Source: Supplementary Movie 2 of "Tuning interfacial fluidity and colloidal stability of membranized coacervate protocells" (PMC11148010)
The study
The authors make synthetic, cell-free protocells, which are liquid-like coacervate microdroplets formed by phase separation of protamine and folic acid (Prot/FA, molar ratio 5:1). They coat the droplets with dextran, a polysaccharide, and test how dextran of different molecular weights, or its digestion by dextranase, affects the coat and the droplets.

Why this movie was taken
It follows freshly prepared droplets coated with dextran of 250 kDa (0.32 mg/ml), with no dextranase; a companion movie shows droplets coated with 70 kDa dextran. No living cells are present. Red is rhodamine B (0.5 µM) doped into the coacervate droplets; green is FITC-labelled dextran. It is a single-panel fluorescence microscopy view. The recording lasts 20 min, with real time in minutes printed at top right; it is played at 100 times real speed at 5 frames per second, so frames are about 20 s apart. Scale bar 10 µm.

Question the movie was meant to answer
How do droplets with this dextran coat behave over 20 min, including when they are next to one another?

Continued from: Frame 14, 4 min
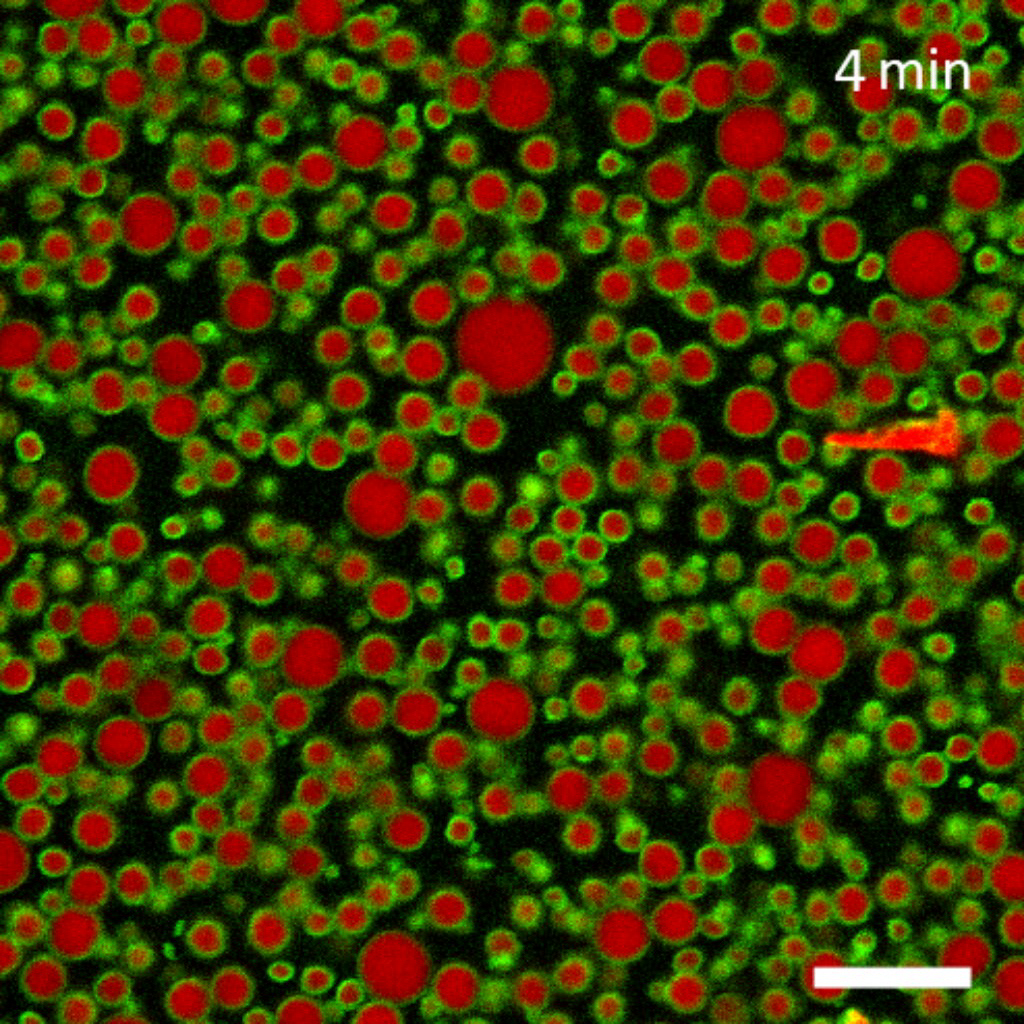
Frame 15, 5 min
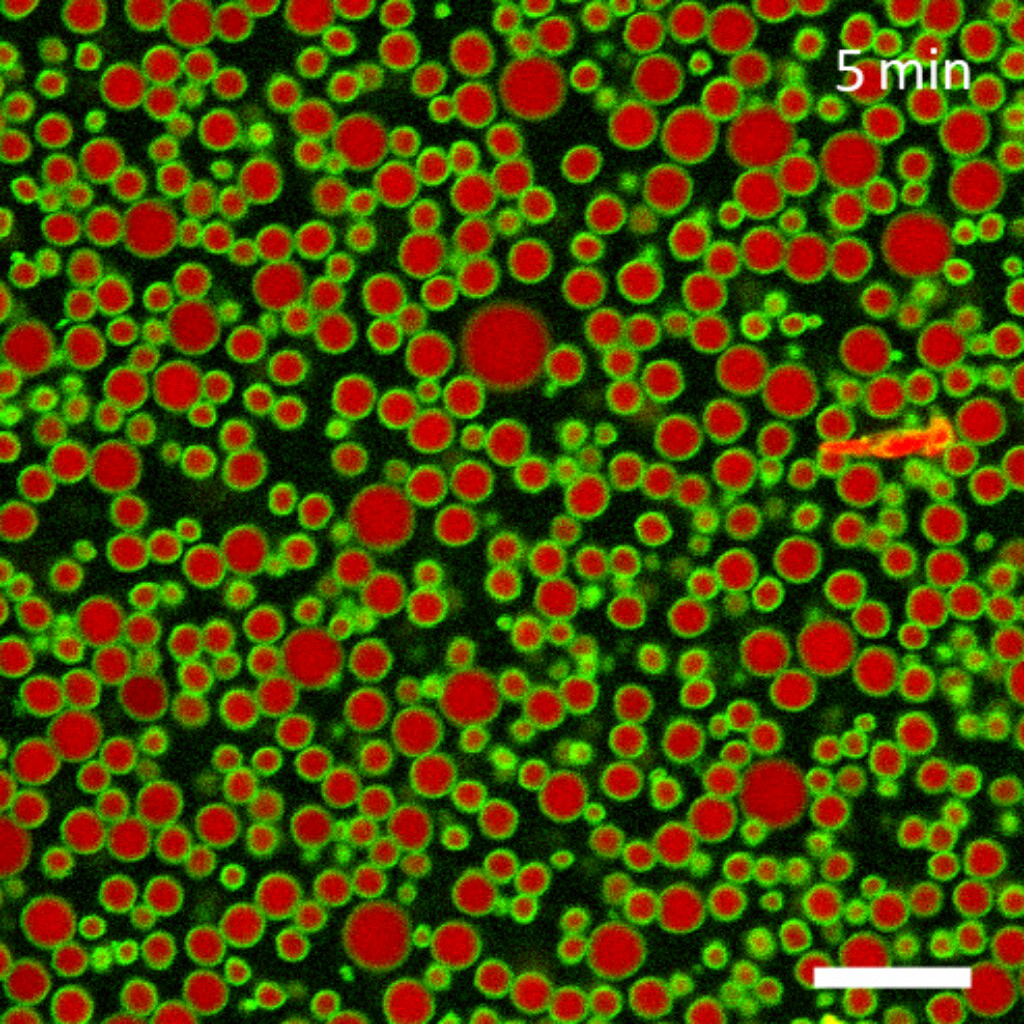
The coated droplets are still swapping neighbours rather than merging. In the lower right, the left member of a touching trio parts from its 3.5 µm partner and probably comes up against the third droplet, with all three cores keeping their size. The upper two droplets above the strand, which had closed up, now seem almost 2 µm apart, and the tight cluster near the middle has loosened. These reversals fit a dextran coat that allows close contact with only weak, short-lived adhesion.

The plane now lies lower, nearer the middles of small droplets, so their FITC-dextran rims look crisp and nearly continuous. The central droplet appears narrower again, about 5.4 µm, favouring focus over fusion for its earlier widening. Its rim is less than half as bright as that of droplets near 2 µm, and it was also faint when this droplet was cut at its widest, so an oblique cut alone does not explain it and its coat is probably sparser.

One free 2 µm droplet near the middle is lemon-shaped: its coat may resist rounding, or it may have merged recently. The dim droplet stays unmixed.

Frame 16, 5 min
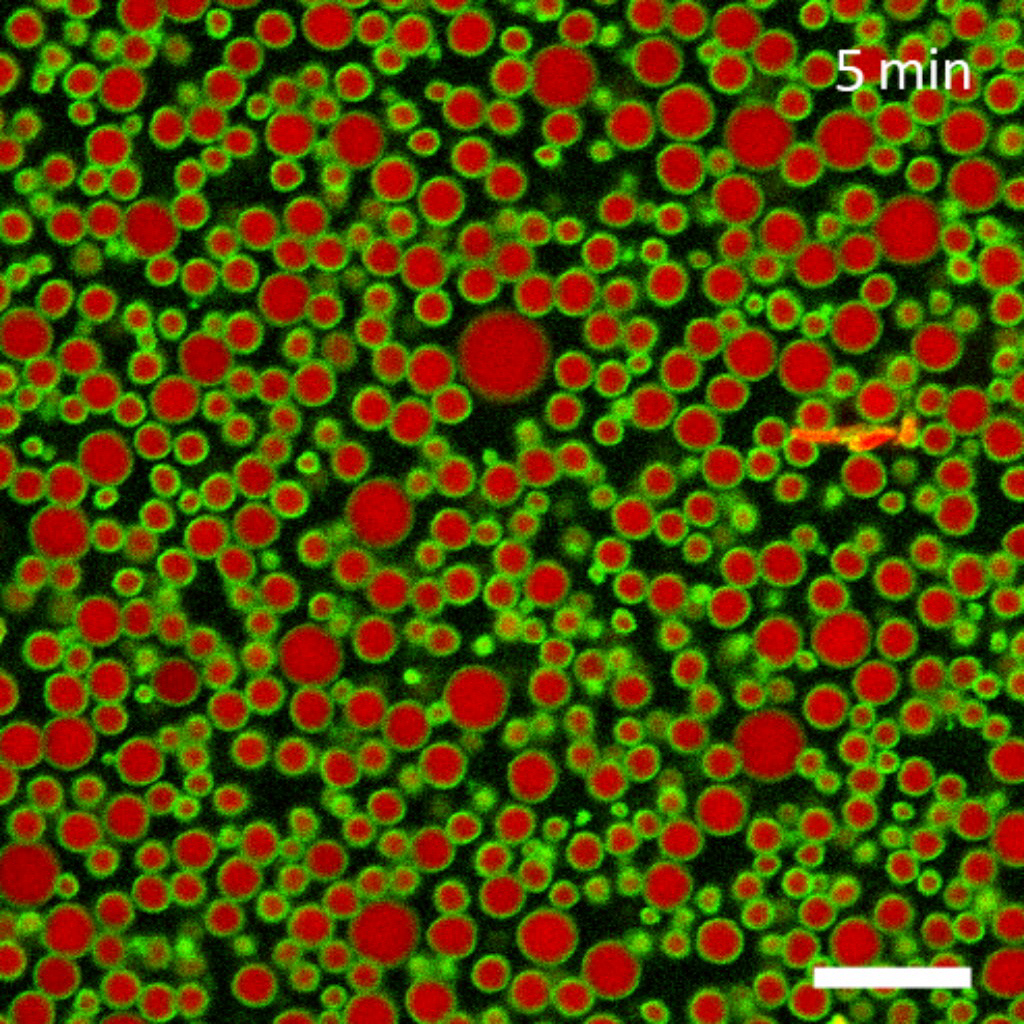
The coated droplets keep breaking contacts and changing partners, again without visible fusion. In the lower right, the 4.2 µm droplet shifts about 3 µm and parts from the 3 µm neighbour it nearly touched, opening a gap of roughly 1.5 µm while both cores keep their size. In the trio above it, the lowest member has probably also moved away from its larger partner, about 2 µm. Even close packing has not locked these droplets in place, as expected if the dextran coats adhere only weakly.

The dim droplet travels about 2 µm among new neighbours and stays about 3 µm wide, so it has not fused. Its rhodamine signal is nonetheless creeping up, from about 63% of that in similar-sized droplets at time zero to about 72% now. Dye probably enters slowly from the surrounding water, so the coat can block fusion without sealing off small molecules.

The central droplet again looks slightly wider, about 5.7 µm, within its earlier focus-related variation. The strand drifts about 2 µm without rounding up, still behaving as a solid; its thinner, broken look probably reflects a different cut.

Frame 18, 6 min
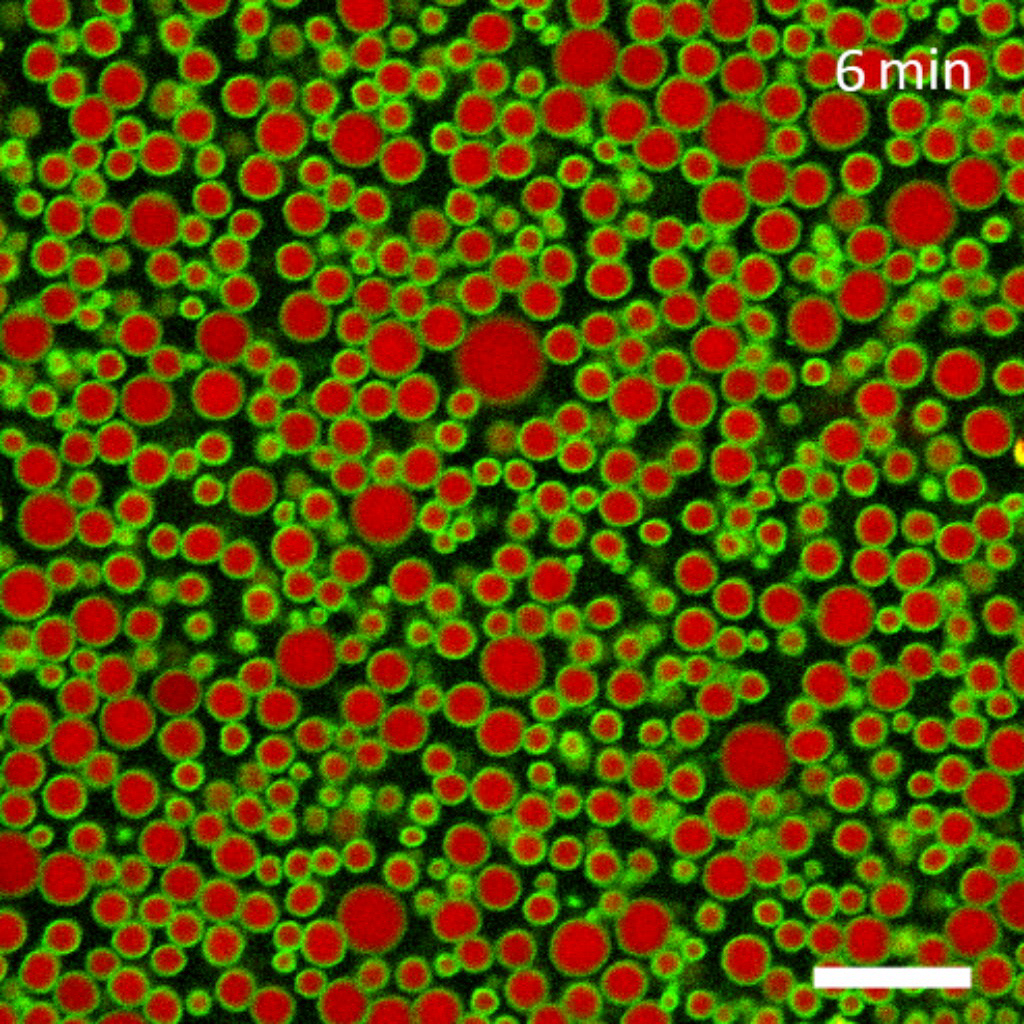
The dextran coat withstands another approach between sizeable droplets. Near the bottom of the field, two droplets of about 3.6 µm start nearly 1 µm apart, probably come into contact within about 20 s, then part by a similar distance, each keeping its size and rhodamine core. Mere proximity evidently does not commit them to fusion. The hydrated chains probably keep the coacervate liquids from bridging, so thermal motion or local flow can separate them. Another pair, above where the strand had been, closes until the FITC-dextran rims nearly touch, with both cores still distinct.

The dim droplet moves back and forth by 1 to 2 µm without changing size. It still carries only about three quarters of the rhodamine signal of similar-sized droplets, and its gain is gradual rather than stepwise, so slow dye uptake fits better than core mixing.

Many small droplets look crisp and the central one narrows to about 5.4 µm, suggesting a lower focal plane rather than loss of material. The strand has left the plane, leaving only a faint rhodamine haze, so it has probably lifted or been missed by the cut rather than dissolved.

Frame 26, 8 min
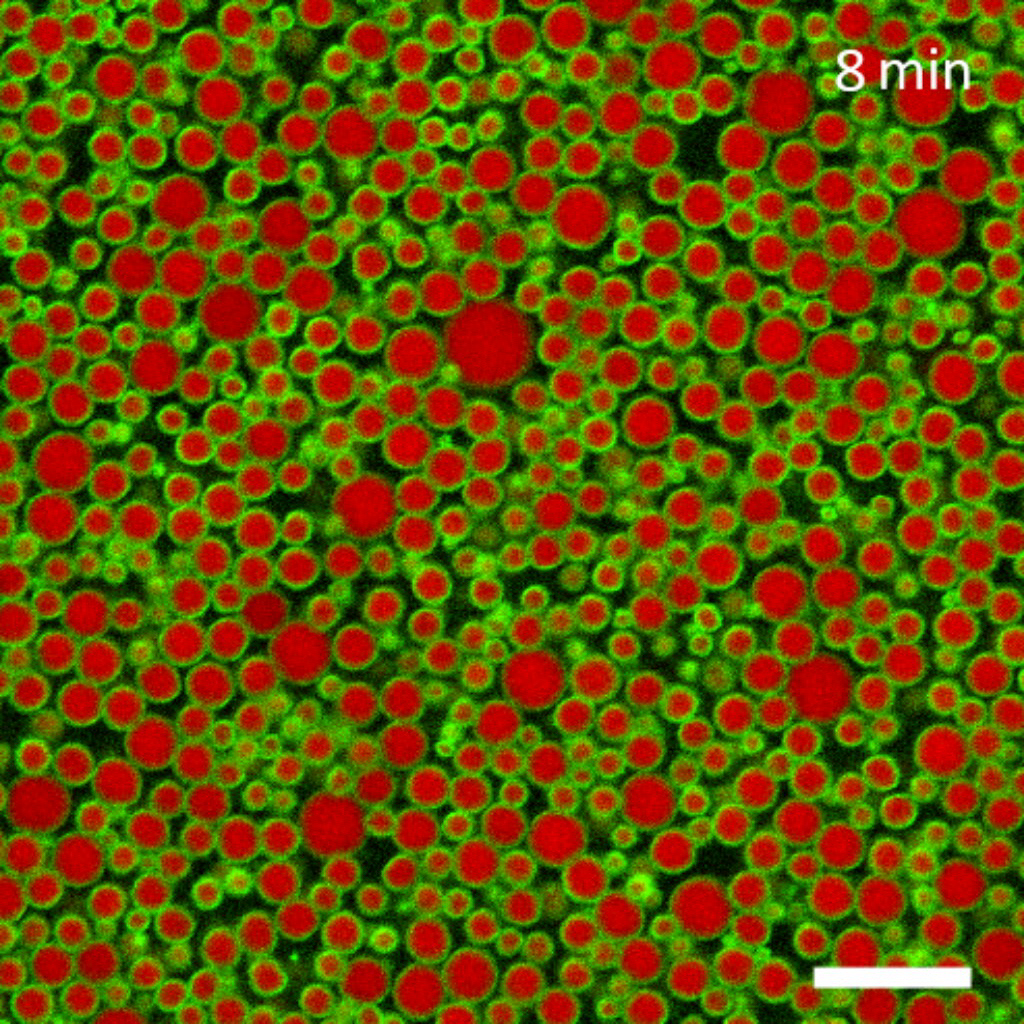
Settling and rearrangement now pack the layer more tightly, making a harder test of the dextran coat, and it still shows no visible failure. A gap several micrometres wide opens below the middle and fills within about 40 s, so the crowded layer remains fluid, probably stirred by local flow as well as thermal motion. By 8 min most neighbours touch or nearly touch, yet they stay round with separate cores, so packing is not pressing them hard enough to flatten.

The dim droplet gives the best evidence. It travels several micrometres to a brighter 3.7 µm droplet, the one that has barely moved since the start, then stays against or very near it for over a minute while swinging about 45° around its edge. Fusion would join the two cores and even out their rhodamine, but both keep their size and outline. The dim core does brighten slightly, from about 75% to 78% of similar-sized droplets, yet no faster than before this contact, so the dye probably arrives through the water. Weak adhesion or caging by neighbours could hold this pair while the hydrated coats let them slide.

The central droplet, about 5.5 µm, has not grown beyond its focus-related variation.

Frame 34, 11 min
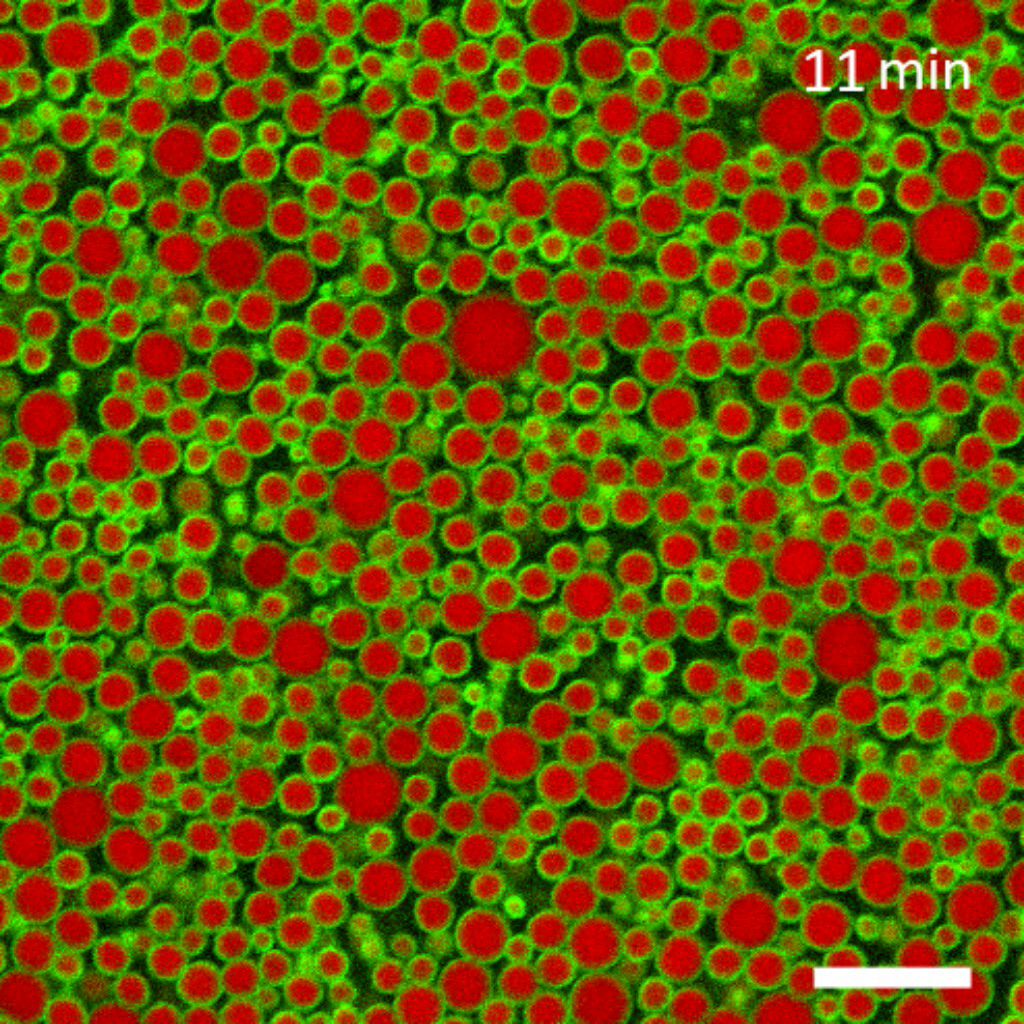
The dim droplet and its brighter 3.7 µm partner have come apart, so even prolonged close contact did not commit their coated cores to fusion. A gap has opened by about 9 min and widens slowly to roughly 2.5 µm, with smaller droplets now occupying it. Both keep their size, and the dim core, at about 79% of the rhodamine signal of similar-sized droplets, has scarcely gained dye, so their liquids have not merged. Their association was therefore reversible: weak adhesion or caging by neighbours could have held them, but not a permanent bond between coats.

The wider population also shows no clear coarsening. Several droplets of about 4 µm shift by around 3 µm without growing, and small droplets remain abundant, so neither coalescence nor ripening (transfer of material from small to large droplets) is visibly consuming them. Dense packing slows escape without jamming the layer. The central droplet, about 5.1 µm, looks slightly narrower, more likely from a different cut than from material loss.

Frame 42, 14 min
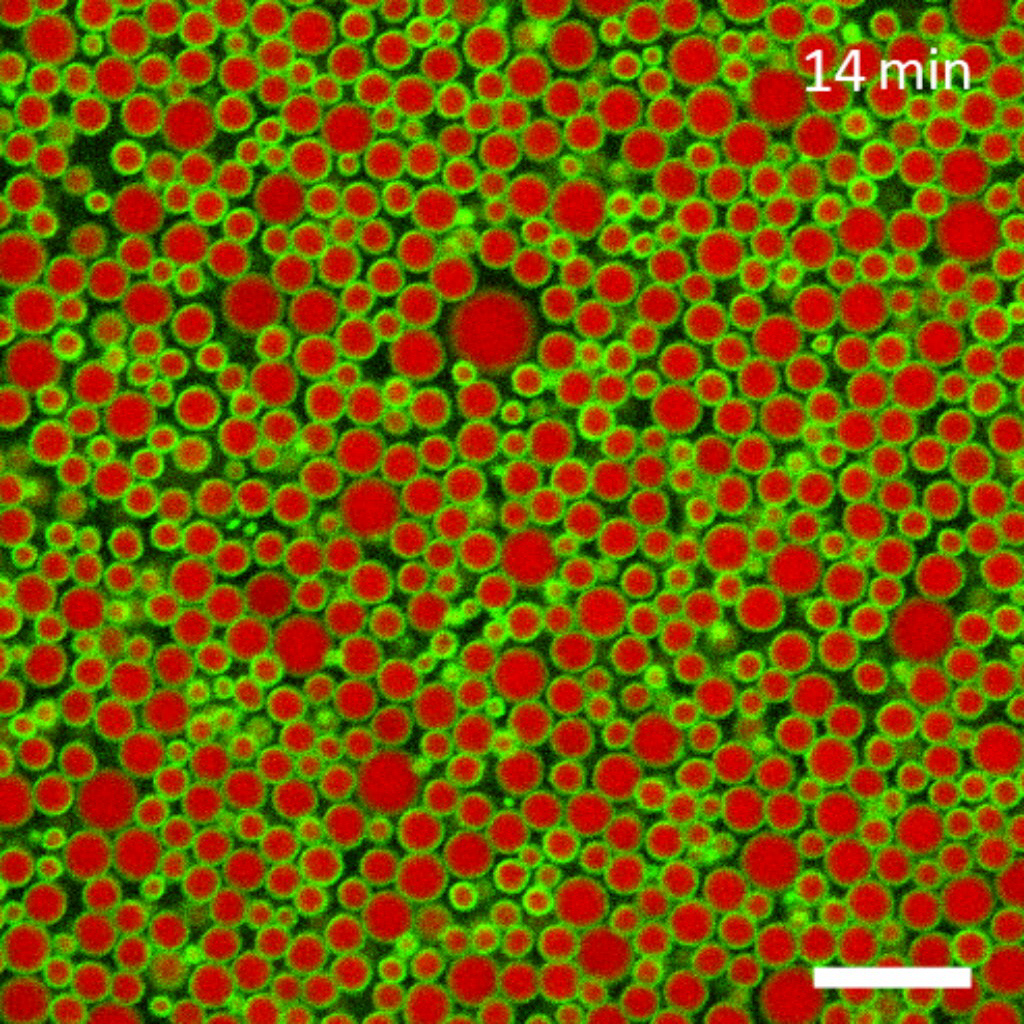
The dim droplet now meets its 3.5 µm partner a second time, again without fusion. It approaches gradually, closes the former 2.5 µm gap to contact or nearly so by about 13 min, then parts to roughly 0.8 µm. Both cores keep their size, and the dim one still has only about 82% of the rhodamine signal of similar-sized droplets. Such repeated access without merging implies that the dextran coat still blocks bridging after 14 min, while its return could reflect weak attraction or simply caging by the crowd.

Mobility is uneven within the layer. The partner barely moves, just as it did before the layer filled, so it is probably attached to the floor rather than caged. The large right-hand droplet shifts about 5 µm, mostly early, without growing. Some droplets thus seem anchored while free ones rearrange locally. Two droplets of just over 3 µm at upper left probably also separate, from near contact to more than 3 µm.

After a hazy stretch, small droplets show crisp, nearly continuous FITC-dextran rims, so the haze was mainly focus-related rather than coat loss. The central droplet remains about 5.1 µm; the clearing around it may partly reflect a cut below its widest level.

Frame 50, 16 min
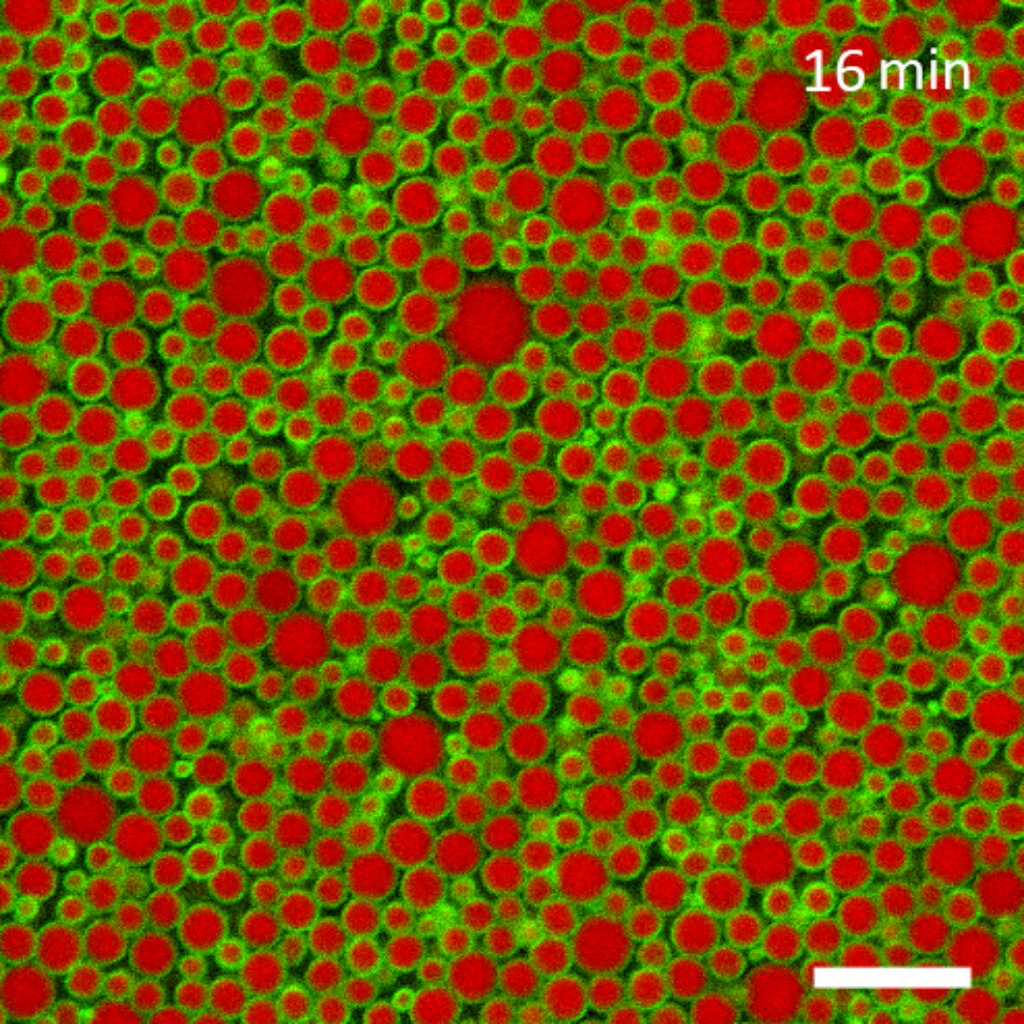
The layer now behaves like a crowded fluid whose coated droplets move in local steps, with no visible fusion. The right-hand large droplet shifts about 2 µm, holds nearly still for about a minute, then moves roughly 1.5 µm more. The lower large droplet jitters by about 1 µm at first and then moves some 2.5 µm. Neither grows. Their different timing argues against uniform flow and suggests that neighbours cage each droplet until a space opens, which weakly adhering dextran coats would permit. Crowding is also slowing the layer: droplets wider than 2.5 µm now typically move about 0.5 µm in 20 s, half of what they did in the first 5 min.

By contrast, the dim droplet and its 3.5 µm partner stay side by side throughout, with centres about 3.5–4.1 µm apart. The dim core stays at 81–85% of the rhodamine signal of similar-sized droplets, so this renewed closeness brings no sudden mixing.

The clearing around the central droplet widens when the focal plane drops and nearly closes as it rises, supporting a geometric origin over repulsion. Its core returns to about 5.1 µm, and small droplets remain abundant, so coarsening is still not evident.

